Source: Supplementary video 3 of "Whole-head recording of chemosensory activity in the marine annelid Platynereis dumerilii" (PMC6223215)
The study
The authors hold live juveniles, about 6 days old, in a microfluidic chip without anaesthetic, leave the head exposed to flowing seawater, and record calcium activity across the whole head while switching between plain seawater and seawater carrying a chemical (1-butanol, amyl acetate, glutamate or sucrose).

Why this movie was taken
It shows the area of the apical organ, a sensory organ of marine larvae, where the authors examined a pair of cells close to the dorsal head surface, near a neurosecretory neuropil. Eggs were injected with GCaMP6s mRNA, so the calcium sensor is expressed throughout the body (grey, brighter when calcium rises). Confocal recordings used 12 horizontal planes 5 µm apart, each plane imaged once per second. The movie is one grey panel, played at 15 times real speed. It has no labels, clock or scale bar; the animal, plane and any stimulus timing are not given. Stimuli and flow controls in the study lasted 15 s each, with 20 s rests.

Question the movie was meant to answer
How does the calcium signal of cells in the apical organ area behave over time, and how does it relate to that of nearby structures?

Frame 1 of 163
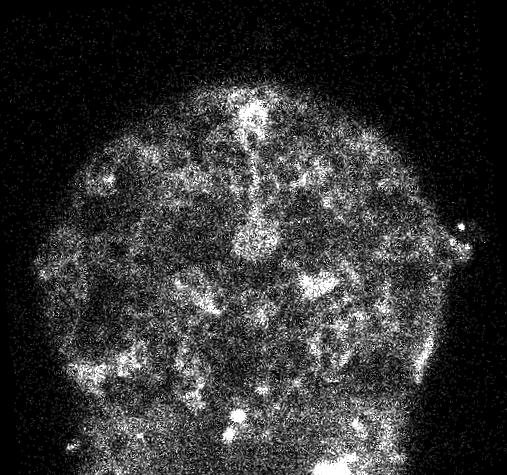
The juvenile's apical organ area belongs to a small brain in which sensory cells, often flask-shaped with a process toward the head surface, lie close to neurosecretory cells. In 3-day Platynereis larvae, electron microscopy shows mostly sensory neurons, many in left-right pairs, sending neurites packed with peptide vesicles into a small central neurosecretory plexus (PMC5747525). When a cell here is excited, calcium enters through channels or leaves internal stores; GCaMP6s binds it and brightens within a fraction of a second, then fades over seconds as calcium is pumped away. The recording asks whether these cells fire, in what rhythm, and whether nearby structures follow, with or without a chemical cue.

At this moment most of the head tissue sits at a low, uneven baseline. On the midline, a moderately bright rounded body connects by a thin strand to a brighter cluster near the anterior margin, an arrangement that could be a cell or neuropil with its process, though one plane cannot settle which. Behind it, two bright patches flank the midline, one on each side and already unequal; they could be paired cells or neuropil. One frame cannot separate high calcium from more sensor, thicker tissue or autofluorescence, so activity must be judged from change over time.

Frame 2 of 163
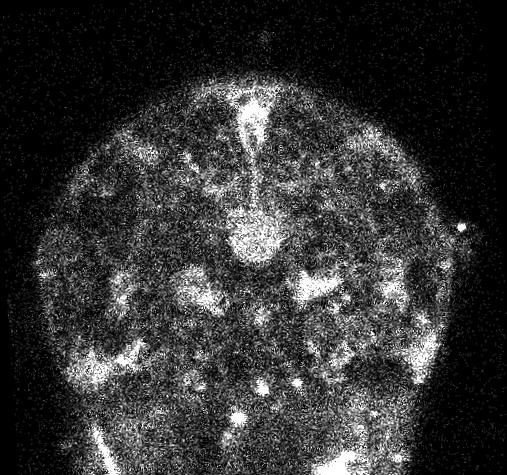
The unanaesthetised head has probably shifted slightly through the optical plane, so this first step says more about anatomy than firing. The midline body looks broader and brighter, but at the same moment paired patches appear farther out on both sides, a thin line shows up behind the head on one side, and other bright spots fade or vanish. A calcium rise would brighten cells in place, whereas this mixed gain and loss fits a new slice of tissue, perhaps after a small muscle contraction or as scanning settled. A simultaneous calcium rise in the midline body cannot be excluded.

The new slice clarifies the wiring: the anterior cluster tapers like a funnel into the strand, which runs back to the rounded body. Spanning about an eighth of the head's width, that body seems large for one cell, so it is more probably a neuropil, possibly the neurosecretory one, with processes bundled toward the surface.

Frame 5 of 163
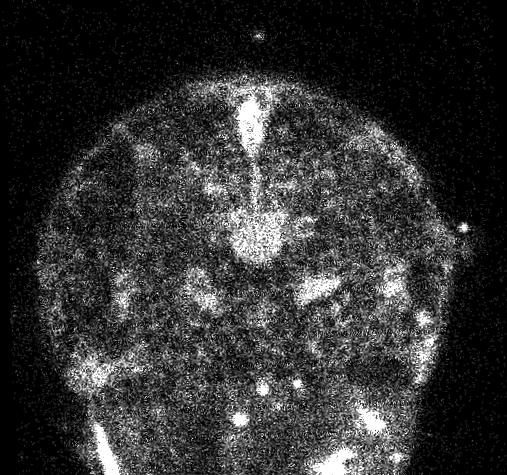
The tissue just behind the head gives the clearest candidate for a real calcium event so far. On one flank, an oblique, elongated patch goes from barely visible to very bright in a single step (about 1 s if each frame is one recording cycle), while the compact spots near the midline stay in place. That speed and shape would fit calcium release in a muscle fibre, though a gland cell or tissue sliding into the plane remains possible.

In the apical area, the anterior cluster fills in over two steps and stays bright, its darker core disappearing. This could be a calcium rise in the cluster, but the slice is probably still settling, because one of the paired patches and several posterior spots fade gradually over the same interval. The midline body hardly changes in brightness, so it gives no sign of following the cluster. It does gain broader anterior shoulders and a faint patch alongside, possibly an adjacent cell or lateral neurites entering the neuropil.

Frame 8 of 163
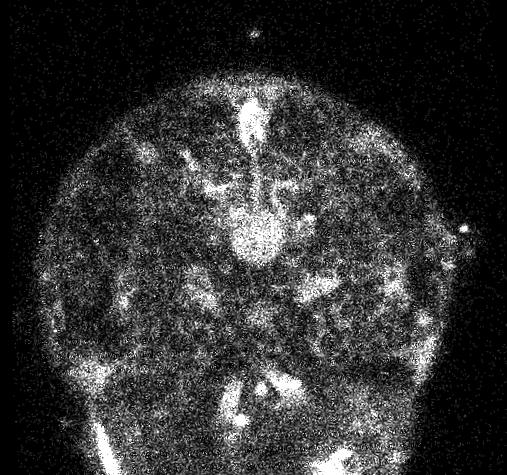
The apical organ area shows its first weak joint activity. From frame 6, thin branches on both sides of the strand brighten together with small rounded profiles where they meet the midline body, most clearly in one outward process, and the body itself rises slightly, by about 5%. Structures elsewhere hold their brightness, so a modest calcium rise in a pair of neurons whose neurites join the body explains this better than a focal change.

Other cells fire in brief, separate events. A small round cell on the midline just behind the body lights up in one step, at frame 6, with a dim centre that could be its nucleus, then fades well toward baseline over the next two. This fast rise and slower decay is what a GCaMP6s transient looks like. The oblique flank patch also fades in place, which favours a calcium event there over sliding tissue.

At the rear of the head, two elongated structures then flare on either side of the midline at frame 8. One was faintly visible a step earlier, and the compact spots between them stay put, so this is probably a near-synchronous bilateral calcium rise, perhaps in muscle fibres or paired gland cells sharing a drive. The anterior cluster stays bright.

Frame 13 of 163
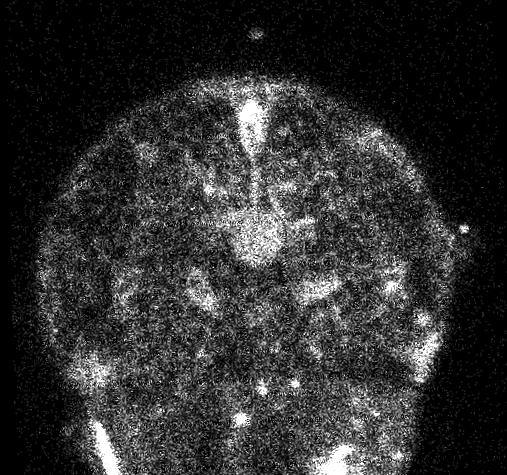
The paired structures at the rear of the head end their calcium rise together. Both dim over two to three steps and are nearly back to baseline by the fourth, without moving. A parallel decay on both sides, with a rise within a step or two, supports the near-synchronous transient proposed earlier and suggests a shared drive, though it does not show whether these are muscle or gland cells. The compact spots beside them keep their brightness, including one left exposed where the structure on one side faded, so they are probably autofluorescent granules or steadily bright cells rather than part of the event.

The apical pair ends its own weak rise over the same seconds. The branch that was brightest on one side of the strand loses most of its gain by frame 12 to 13, both rounded profiles dim, and the midline body slips back by roughly a tenth. A shared rise and fall within about 7 s, at roughly one frame per second, fits a small joint calcium event. The anterior cluster stays bright. Beside the midline body, a rounded profile with a dim centre gives way to a short process, which a slight focal shift would explain as readily as calcium.

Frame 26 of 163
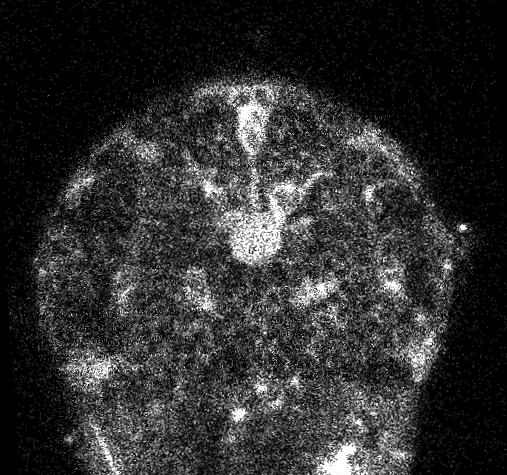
The two apical cells that feed the midline body now fire one after the other. On one side the soma, its bent inner neurite and outward process brighten from frame 16, peak by about 19 and then dim. As they peak, the counterpart across the strand brightens, reaches its maximum near 21 and is nearly back down by 25, before both cells begin to brighten again at 26. A continuous path from the body's anterior shoulder outward and forward appears with the second cell's rise. Staggered, reversible rises in place fit calcium in a pair of cells, perhaps sensory-neurosecretory neurons, that can fire separately, better than a slow tilt would.

The midline body brightens with the second cell, dips with it at frame 25 and rises again at 26. This strengthens the idea of a neuropil containing these cells' neurites, but does not prove that they drive it.

The anterior cluster meanwhile dims slowly and regains a darker core with a brighter rim. The bright line on one flank behind the head and a speck outside the head dim over the same seconds, so a slow focal drift is the simplest cause.

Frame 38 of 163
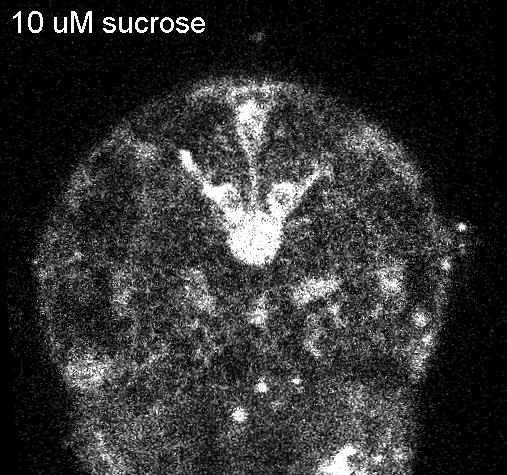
The paired apical cells now fire together with the midline body, in two surges. The first builds from frame 27 to 28, peaks at 31 to 32 as the 10 µM sucrose label appears, and fades by 35 to 36; a stronger surge then rises within about 2 s from frame 37. The sucrose label first shows at frame 32, so the first surge began about 4 s before it and sucrose cannot have started it. Both cells show rounded somata with dim, probably nuclear, centres and slender processes running outward and forward, while their inner ends merge with the brightening body. Other structures keep their positions and the anterior cluster does not follow, so calcium is a better explanation than tilt.

These are probably the pair the study examined. Their joint activity supports a neuropil filled partly by their own neurites, as paired sensory-neurosecretory cells do in younger larvae (PMC5747525), perhaps under shared drive or coupling. In the second surge both cells and the body jump in the same frame, so their order is unresolved.

Sucrose could still have promoted the second surge, about 5 s after the label. A small midline cell behind the neuropil brightens at frame 36, just before that surge, then dims as it peaks, so its timing differs.

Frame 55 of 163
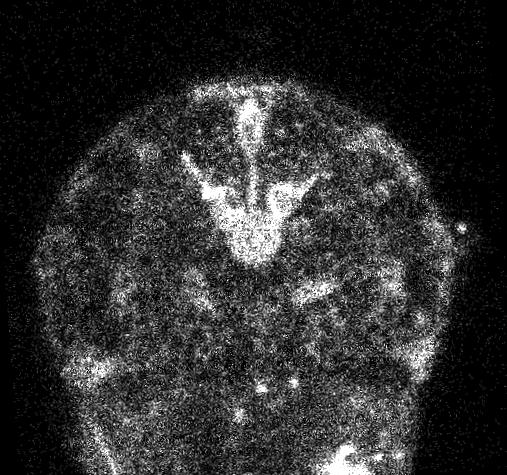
The paired apical cells and the midline body hold high calcium together through the rest of the sucrose period and a few seconds beyond. Body, somata and outward processes stay near the display's upper limit from frame 38 to about 51, some 14 s at roughly one frame per second. Such a plateau suggests sustained or repeated firing that outpaces calcium clearance and the sensor's decay, although about half of the body is clipped and separate surges could be hidden.

The fall starts at frame 52, about 5 s after the last labelled frame. The body leads: by 55 it has lost about half of its gain, whereas both somata keep more than four fifths. Thin neurites in a neuropil, with much membrane for their volume, would clear calcium faster than cell bodies. A fall near sucrose offset fits a stimulus-maintained response, but one trial cannot exclude a spontaneous bout ending by chance.

The anterior cluster keeps its bright rim and does not share the rise and fall. The small midline cell behind the body dims, partly recovers, then disappears while the pair is still bright, so it follows its own timing. Lateral to the pair, a small ring-shaped cell starts to brighten on one side from about frame 47, probably a separate calcium rise.

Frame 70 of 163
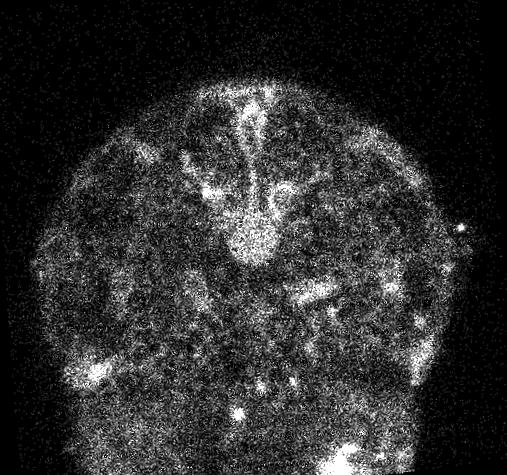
The paired apical cells rise again, partially, with no stimulus label showing. Their somata and outward processes fade until about frame 58 to 60, recover modestly by 61 to 63, stay raised through 68, and then fall clearly by 70, all in place. The somata had lost only about half of their gain before this second rise, so it is renewed firing on top of a falling signal and not a bout from rest. The midline body follows the same course at a lower relative level. Firing therefore continues without the sucrose label, although a delayed after-effect of the stimulus, or of the switch back to seawater, remains possible.

At frame 70 the outward processes have nearly faded and one soma is a thin ring around a probable nucleus, while the body still looks moderately bright. Its gain, however, is almost gone, and the somata keep a third to a half of theirs. The body's remaining signal is therefore probably its resting level, as expected of a neuropil packed with sensor-filled neurites.

The anterior cluster keeps its rim and dim core without a matching surge. The small ring-shaped lateral cell reaches its maximum at frames 57 to 60, as the pair dims, and then fades, so it is probably separately active.

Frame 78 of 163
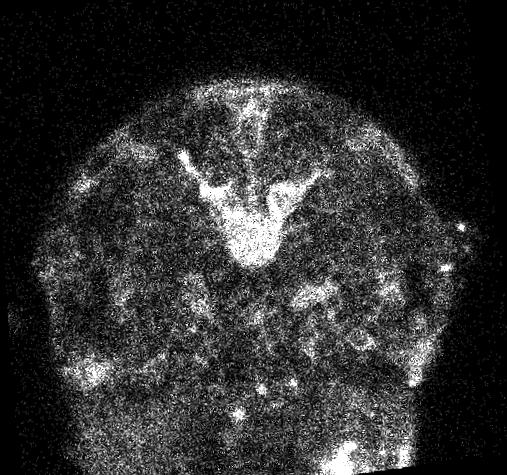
The apical pair and the midline body begin another joint bout with no stimulus label showing, which strengthens the case for recurrent firing that does not need sucrose. This time an order is visible: somata and processes sink almost to baseline by frame 73, the body jumps to about two thirds of its coming plateau at frame 74 while they are still dim, and they then climb from frame 75 to a strong signal at 77 and 78. If the body is a neuropil, excitation may reach the pair's neurites there before calcium builds in the somata. Thin neurites can also report calcium sooner than somata, and other cells' neurites could contribute.

The small midline cell behind the body flares from frame 71, peaks at 73, one frame before the body jumps, and is much weaker by 75. It flares again at 76, at about two thirds of the first flare, while the pair is climbing. It also preceded the strongest sucrose-period surge, so it may belong to the rhythm's circuit, but two such sequences do not show that it drives the pair. The anterior cluster and strand do not join, and dim slightly by frame 78, perhaps from a small focal change.

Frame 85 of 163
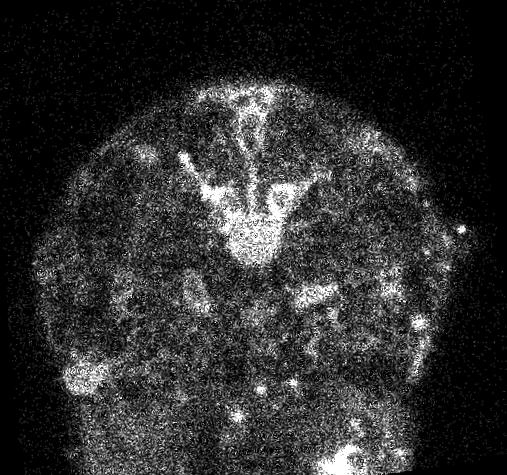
The apical pair and the midline body hold this bout for about 10 s at roughly one frame per second, then begin to come down. All three stay bright through frame 84; by 85 the body has lost nearly half of its gain, while the somata and outward processes are only a little weaker. The body led the fall in the earlier bout too, which fits quicker calcium clearance in thin neurites than in somata. A plateau this long with no stimulus label showing resembles the one during sucrose, so sucrose is probably not needed to sustain firing, and the earlier offset may have been coincidental.

The small midline cell behind the body flares again, peaking at frames 81 to 82 and fading through 83 to 85, while the pair is still high. This makes it less likely that the cell leads the rhythm; it more probably runs largely on its own timing.

The anterior cluster and strand sharpen into bright walls around dim cores, perhaps flask-shaped cells with unlabelled nuclei. Because the head margin and flank change shape at the same time, a small focal shift explains this better than calcium.

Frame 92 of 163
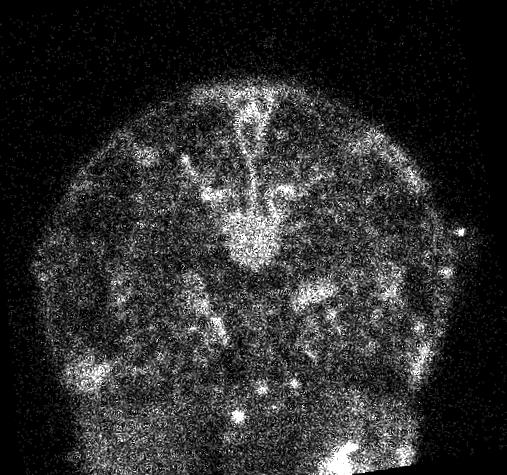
The apical pair and the midline body are coming out of their bout slowly, then more steeply. Somata and outward processes dim only gradually through frame 90, and by 92 the somata have lost about half of their gain. Firing therefore probably tapers before it stops, since an abrupt stop would show the sensor's own decay from the outset. The body has already lost about half of its gain by 86 and is at less than a third by 92. It still looks brighter than the somata because its resting signal is higher, not because its calcium clears more slowly. The anterior cluster and strand change much less, so a focal shift alone is unlikely to explain the fall.

Behind the apical area, thin structures beside the flanking patches brighten as the pair fades, weakly on one side at frames 90 to 91, strongly on the other at 91 to 92. The stronger one goes from background to near its peak in one to two steps and holds its place, so a calcium rise in a neurite or muscle fibre is more likely than tilt. The small midline cell gives only a weak flicker near frame 86, without a matching change in the pair.

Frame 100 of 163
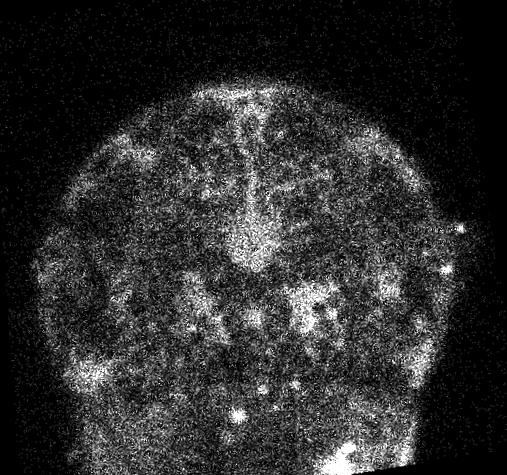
The apical pair is now in a quiet phase between bouts. The somata and inner processes lose most of their signal between frames 93 and 96 and stay near baseline through frame 100, with only faint traces of outward processes. The midline body reaches its floor by frame 95, slightly ahead of the somata, and then stays at a modest level with its outline intact. That level is therefore a resting signal, probably from densely packed sensor-filled neurites, or ongoing input from other cells. The pause already lasts about 5 s at roughly one frame per second, longer than the brief trough near frame 73, so the rhythm is irregular.

Cells behind the body are active while the pair is silent. From frame 98 a cell just behind one flanking patch brightens over 2 to 3 s around a small dim spot, possibly an unlabelled nucleus, making the patch seem to extend backward. The patch itself and the bright flank structures stay constant, so this is probably a calcium rise in that cell. The thin structure on the other side also remains bright. The small midline cell reappears at frame 100; whether it again precedes a bout remains to be seen.

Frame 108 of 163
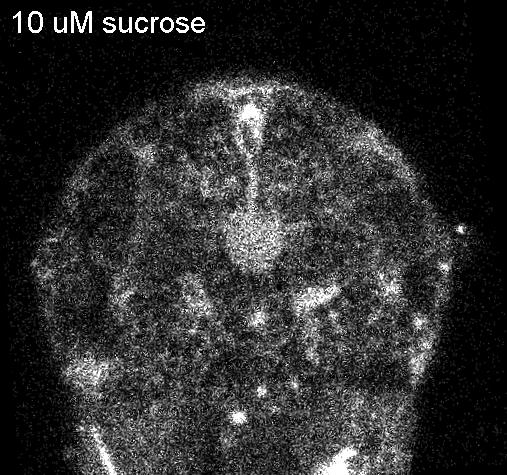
The apical pair stays quiet through the first 6 to 7 s of a second 10 µM sucrose label, first shown at frame 102. Its somata and outward processes remain at baseline through frame 108 and the midline body stays at its floor. In the first trial the pair was already firing before the label appeared, so neither trial shows a prompt sucrose response. Late delivery is unlikely to explain the silence: in the study's other recordings, responding head cells brighten about 2 s after the 1-butanol label. An intrinsic, irregular rhythm is favoured.

The cell behind one flanking patch peaks at frames 101 to 102 and then fades smoothly, losing about half of its gain within 3 to 4 s, while the patch beside it hardly changes. This is the decay of a calcium transient, not a focal change. Because the rise began before the label, sucrose did not trigger it. The small midline cell fades by 105 and returns at 107 to 108, so its flicker at frame 100 led to no bout within this interval.

The anterior cluster brightens steadily from frame 102, most at its outer tip, around a still-dim core. This could be calcium in a sensory ending. However, its walls sharpen and a bright strip appears along one flank behind the head, so a focal shift probably contributes.

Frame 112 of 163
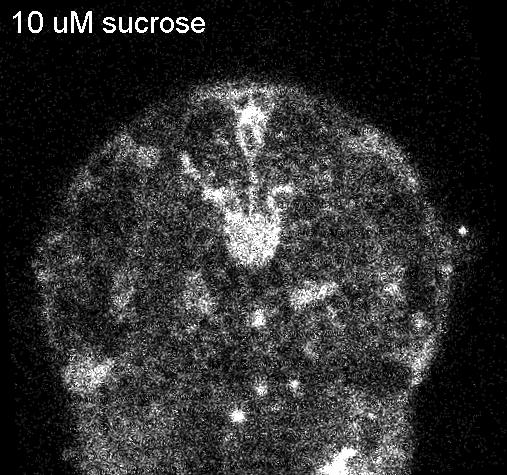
The apical pair and the midline body have started a new joint bout, about 8 to 9 s after the second sucrose label appeared. The body barely changes through frame 110, when a faint outward process is discernible on one side. At frame 111 the body and that cell brighten together to about a third of their coming plateau, and by 112 they pass half of it. The opposite cell lags by 1 to 2 s: at 112 its hooked inner neurite is clear, but its signal has reached only about 30%. The body therefore rises with the leading cell here and does not repeat the clear body-first order of the frame 74 bout, so the sequence is not fixed. One cell or a shared input may recruit the other. The delay differs from the first trial, so intrinsic firing that happens to overlap sucrose remains likely, although a slow chemosensory response is possible.

The small midline cell dims from frame 109 and flares at 112 alongside the pair, another phase relation that argues against a consistent leading role. The anterior cluster and strand do not join the surge, and the cluster's tip stops brightening. The flank strip fades away by 111, which a small movement would explain.

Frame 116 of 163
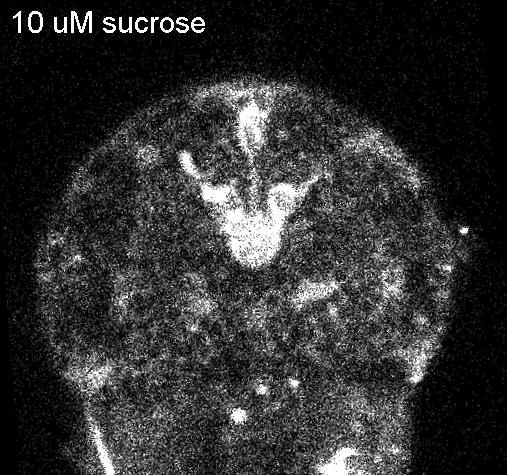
The apical pair builds calcium over about 4 s, at roughly one frame per second, instead of jumping to a plateau. This suggests repeated firing that adds calcium faster than it is cleared. The midline body brightens alongside them, reaching near the display limit by frames 115 to 116.

The two cells fill differently. One already has a bright outward process at frame 113. In the other, which lags by 1 to 2 s, the hooked inner neurite leads, the signal widens around a dim, probably nuclear, centre by frame 115, and the thin outward process becomes clear last, at 115 to 116. That is too slow for electrical conduction, so it more likely reflects gradual calcium accumulation, with a thin or partly out-of-plane process becoming detectable late. It gives no sign of excitation starting at that process's outer end.

The small midline cell fades by frames 113 to 114 as the pair climbs. The strip on one flank behind the head reappears from 113 to 114 and stays bright, and the anterior cluster, already bright, gains slightly. These two changed together during the preceding seconds, while the pair was silent, so they probably report small shifts of the head through the plane and not activity linked to the bout.

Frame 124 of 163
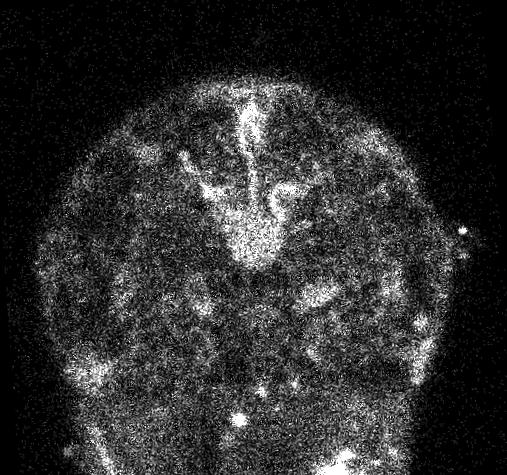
The apical pair and the midline body end this bout slowly at first and then steeply. They are near the display limit through frame 119, only slightly weaker by 121, and clearly dimmer at 123 and 124. The bout has lasted about 10 s at roughly one frame per second, like the unlabelled one from frame 75, which suggests that an intrinsic process sets its length. Still, the sucrose label is gone from frame 118, and the fall again follows within about 5 s, as in the first trial, so an effect of sucrose removal remains possible.

The body again falls first: by 123 it has lost about half of its gain, while the somata keep three quarters or more. At 123 one soma's rim around its probable nucleus is brighter than the body, and at 124 the hooked inner neurite still is. Calcium in the neuropil therefore clears at least as fast as in the somata, as expected for thin neurites.

An elongated patch at one anterolateral head margin flares at 119 and fades by 121 to 122, probably a separately active surface cell. The strand sharpens as the pair dims, more likely from focus than calcium.

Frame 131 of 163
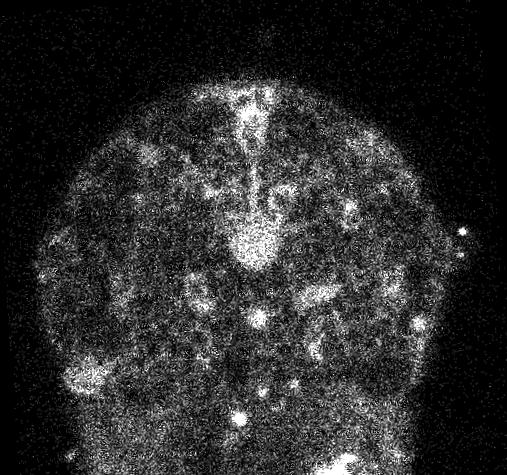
The midline body flares without the apical pair. After a last short joint burst at frames 125 to 126, strongest in one outward process, the pair and body fade through 128. The body then brightens again in place at 130 to 131, to more than half of its bout level, while the somata and processes keep fading toward baseline and the body's anterior shoulders stay dim. Neurites from other cells, or activity confined to the pair's endings, could do this; calcium simply lingering from the bout could not. No stimulus label is showing.

The small midline cell behind the body is absent through 128, bright at 129, slightly weaker at 130 and bright again at 131, suggesting two calcium rises about 2 s apart. Its first flare comes one frame before the body brightens, as it did at frames 73 to 74. It may therefore share an input with, or contribute to, part of the neuropil, although the pair does not follow this time.

Lateral to the pair, a small cell with a dim, possibly nuclear, centre starts to brighten on one side at 129 and is clear at 130 to 131. It rises within 2 s while nearby structures hold steady, so it is probably newly active.

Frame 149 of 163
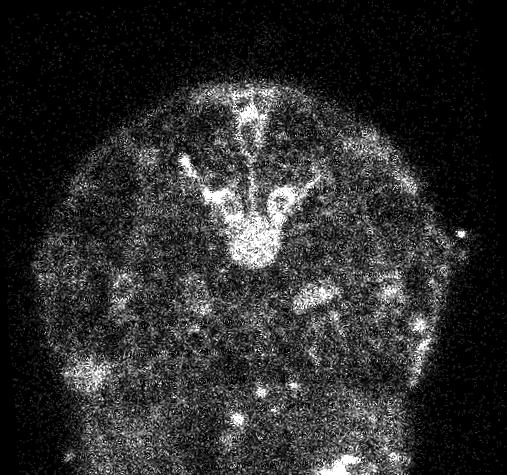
The apical pair and the midline body fire another joint bout after about 12 s of near-silence, with no stimulus label visible. It starts in two steps: somata, inner neurites, processes and body rise together in one frame at 144, hold through 147, and climb again at 148 to 149, with bright cytoplasm around dim, probable nuclei. The somata are weaker than in the earlier bouts, so less calcium has built up.

I called the rhythm irregular, but the major surges begin near frames 37, 75, 111 and 144, about 33 to 38 s apart at roughly one frame per second. A slow intrinsic oscillator could do this. However, the study's 15 s flow plus 20 s rest makes a 35 s cycle, and the two sucrose labels began 70 s apart, exactly two cycles. If unlabelled seawater controls filled the other cycles, each surge began about 5 to 9 s after a switch. A mechanical or flow-evoked response is thus plausible; sucrose itself appears unnecessary.

Before the bout, the body brightens alone at 136 to 137, supporting other inputs to a neuropil, and one apical cell and its process show a small rise that peaks at 140. The small midline cell fades by 137 and shows no flare before this bout, while the anterior cluster does not follow.

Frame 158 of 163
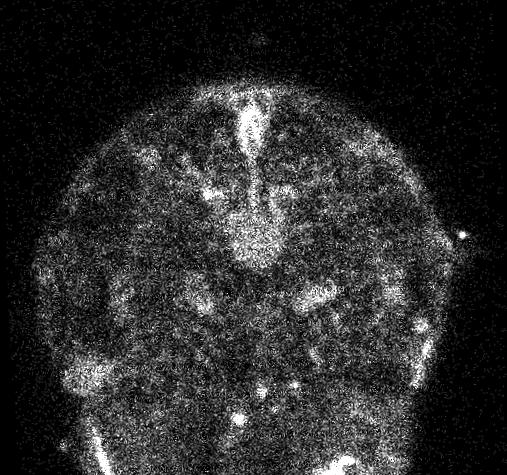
The apical pair and the midline body leave this bout sooner than the others. They are still strong at frame 151, then fade from 152, so the high phase lasts only about 4 to 5 s at roughly one frame per second, or 8 s counted from the first step at 144, against 10 s or more before. My suggestion that an intrinsic process fixes bout length now looks too strong. The cells fall unequally: by 158 the outward processes are nearly lost and one soma is a faint rim with its hooked inner neurite, at about a quarter of its gain, while the other keeps about half. The body fluctuates, with a brief recovery at 154, but reaches its resting level by 157, ahead of the somata as in earlier bouts. This could be calcium clearance with firing tapering off.

As the pair falls, the anterior cluster brightens from 152 and its dim core fills in by 157 to 158, while the strand thickens. The bright line along one flank behind the head returns by 155, as it did near frames 107 and 114, when the cluster also brightened. The cluster has kept company with that line and not with any phase of the pair, so a small tilt or contraction is the likelier cause.

